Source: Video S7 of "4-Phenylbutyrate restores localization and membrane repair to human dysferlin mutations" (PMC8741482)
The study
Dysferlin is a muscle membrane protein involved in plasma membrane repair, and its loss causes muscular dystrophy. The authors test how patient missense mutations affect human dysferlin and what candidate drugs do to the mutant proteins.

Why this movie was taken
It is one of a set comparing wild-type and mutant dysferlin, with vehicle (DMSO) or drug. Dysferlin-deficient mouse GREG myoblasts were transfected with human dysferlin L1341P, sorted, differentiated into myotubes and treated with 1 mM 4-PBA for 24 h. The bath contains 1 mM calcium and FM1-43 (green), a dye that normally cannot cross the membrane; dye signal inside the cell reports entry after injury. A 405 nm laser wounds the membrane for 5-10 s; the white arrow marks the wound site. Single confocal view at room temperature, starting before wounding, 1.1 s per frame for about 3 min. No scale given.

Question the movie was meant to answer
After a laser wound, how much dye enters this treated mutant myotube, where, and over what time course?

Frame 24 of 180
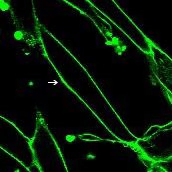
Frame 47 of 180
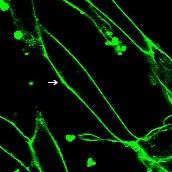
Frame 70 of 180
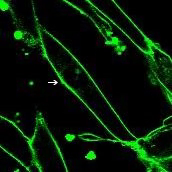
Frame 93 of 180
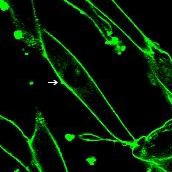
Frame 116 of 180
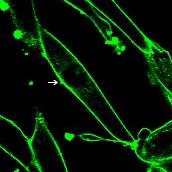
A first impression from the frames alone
Dye uptake starts late and does not slow, the reverse of a burst followed by resealing. Seen: the interior stays almost dark for about 30 s after the pulse, then gains dye to the end without a plateau. The notes measured the tip side rising as fast at the end as at any earlier time. Established: a resealing wound should admit dye fastest at first and then stop; FM1-43 can also permeate some large cation channels. Inference: a tiny persistent leak fits, but so would a delayed route such as calcium-activated channels or lipid scrambling that carries dye to the inner leaflet. Such a route would make slow late uptake a poor measure of hole closure.

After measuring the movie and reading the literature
Dye keeps entering the "repaired" cell, spreading from wound
In one drug-treated mutant muscle cell shown as an example of repair, dye appears at the laser wound within a frame or two and spreads along the cell, so the late start seen inside is mostly travel time, yet the cell as a whole does not stop gaining dye during the three-minute movie.

The decisive test, a second impermeant dye added late, does not exist for this movie, so whether the membrane is open, and by what route, is untested. All counts are one cell per movie.

The myotube carries a dysferlin mutation, was treated with 4-PBA, and is shown by the authors as repaired. The first reader saw its interior stay dark for half a minute and then gain dye to the end, and read this as the reverse of a burst followed by sealing.

Half holds. Away from the wound the cytoplasm hardly changes for 20-30 frames after the pulse and then gains dye without a plateau. The whole section gains signal at a steady 424-528 units per frame from frame 12 to the end. Dark unwounded cells gain almost nothing, but labelled neighbours also brighten, by 12-34% along their walls, so general loading adds something.

The other half fails. A one-frame dip puts the pulse at frame 11. The wall at the arrow brightens by the next frame, and onset travels both ways, to 15 pixels by frames 33-35 and 38 pixels by frames 68-100, not in strict order. Within 10 pixels of the wound, gain falls from 230 units per frame to 17, then to zero by frames 92-121. So a burst-like start does exist, at the wound, and the late interior start is mostly travel time, lengthened by clipping of faint signal. A delayed cell-wide route would not spread like this; a channel or scrambling route confined to the wound could.

The best reading is local entry that begins at once and continues weakly. Continued entry is inferred from the total. Against it, no simple model tested gives both a levelling wound and a steady total: constant entry misses the first, a saturating or clamped wound misses the second.

One of five other movies repeats it clearly: treated wild type (mmc6), onset at frames 16-17 at the wound and 48-91 inside. Wild type in mmc3 repeats it partly, out of distance order. Wild type in mmc5 takes up almost nothing; untreated mutant and untransfected cells fill fast.

The paper already plots the rise: Figure 4B treated-mutant and wild-type means climb almost linearly to frame 180 under text that says resealing, and S8-S10 agree. The nearest paper opened, PMC7409186, found repaired myotubes plateau near 80 s and called cells with a weak continuous rise undetermined. This is a further case, useful as a caution about end-points, not a new mechanism.

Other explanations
1. Early reseal at the wound, then redistribution of dye already inside, including from other planes: about 15%. For: the zone within 10 px stops gaining by frames 92-121. Against: whole-section gain does not decline.
2. Local calcium-activated channel or scrambling near the wound, on from the pulse: about 15%. Fits local start and spread; untested. A delayed cell-wide version is about 3%: onset is immediate at the arrow and travels, and far wall and lower tip stay flat for 80 frames or more. FM4-64 binding in ionomycin-treated Jurkat cells was reversible on washout and read as not internalised, but that is another dye and cell.
3. General loading or endocytosis in all cells: about 7% as main cause, certainly a contributor. For: neighbours' walls +12-34%, right cell 35 to 56. Against: dark unwounded interiors gain 0-2 against +55.
4. Clipping and compression: explain part of the lag, not the order of onset on the wall, which is bright from the start.
5. Focus change: may explain the nuclear spots peaking near frames 75-85; its effect on the total was not measured.

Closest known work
Nearest: PMC7409186 (opened). FM1-43 integrated over whole laser-injured human myotubes: repaired cells plateau at about 80 s; about 50% of annexin-A6-deficient cells were 'undetermined', showing a weak but continuous rise or a high plateau. Same signature and ambiguity. Left as new here: only that it occurs in a 4-PBA-treated dysferlin-mutant myotube presented as repaired, and that the wound zone levels while distal bands and the total keep rising.
PMC6639303 (opened): healthy myoblasts stop FM entry within a minute; ANO5-patient cells continue beyond 2 min; supplies the plateau expectation.
PMC3502493 (opened): dysferlin-mutant human myotubes, peptide rescue, same assay.
PMC7470338 (opened): galectin-1 in dysferlin-deficient myotubes, wound-site FM1-43 to 150 s.
PMC13464014 (opened): dysferlin/annexin A6 loss, FM4-64 over 260 s.
PMC6345885 (opened): TMEM16F, FM4-64 binding reversible.
PMC1779769 (abstract only): FM1-43 permeates mechanosensitive channels in neurons.

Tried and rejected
Delayed cell-wide route: disfavoured by travelling onset. Pure general loading: disfavoured by dark neighbours. Drift and wall saturation as causes: too small. Four boundary models tried (constant, decaying, clamped, saturating): none reproduces both the wound levelling and the steady total. Distance against distance squared did not separate transport laws (r 0.94, 0.92). Edge-tracked bands at the arrow were dropped because the edge finder jumped; fixed masks used. Nuclear spots peaking near frames 75-85 were considered as a free-dye reporter; no like transient in sampled nuclei of mmc6, mmc7 or mmc2, focus not excluded, no claim. Searches on nuclear FM1-43 and wound-diffusion models gave nothing close; PMC7503700 had no matching passage.

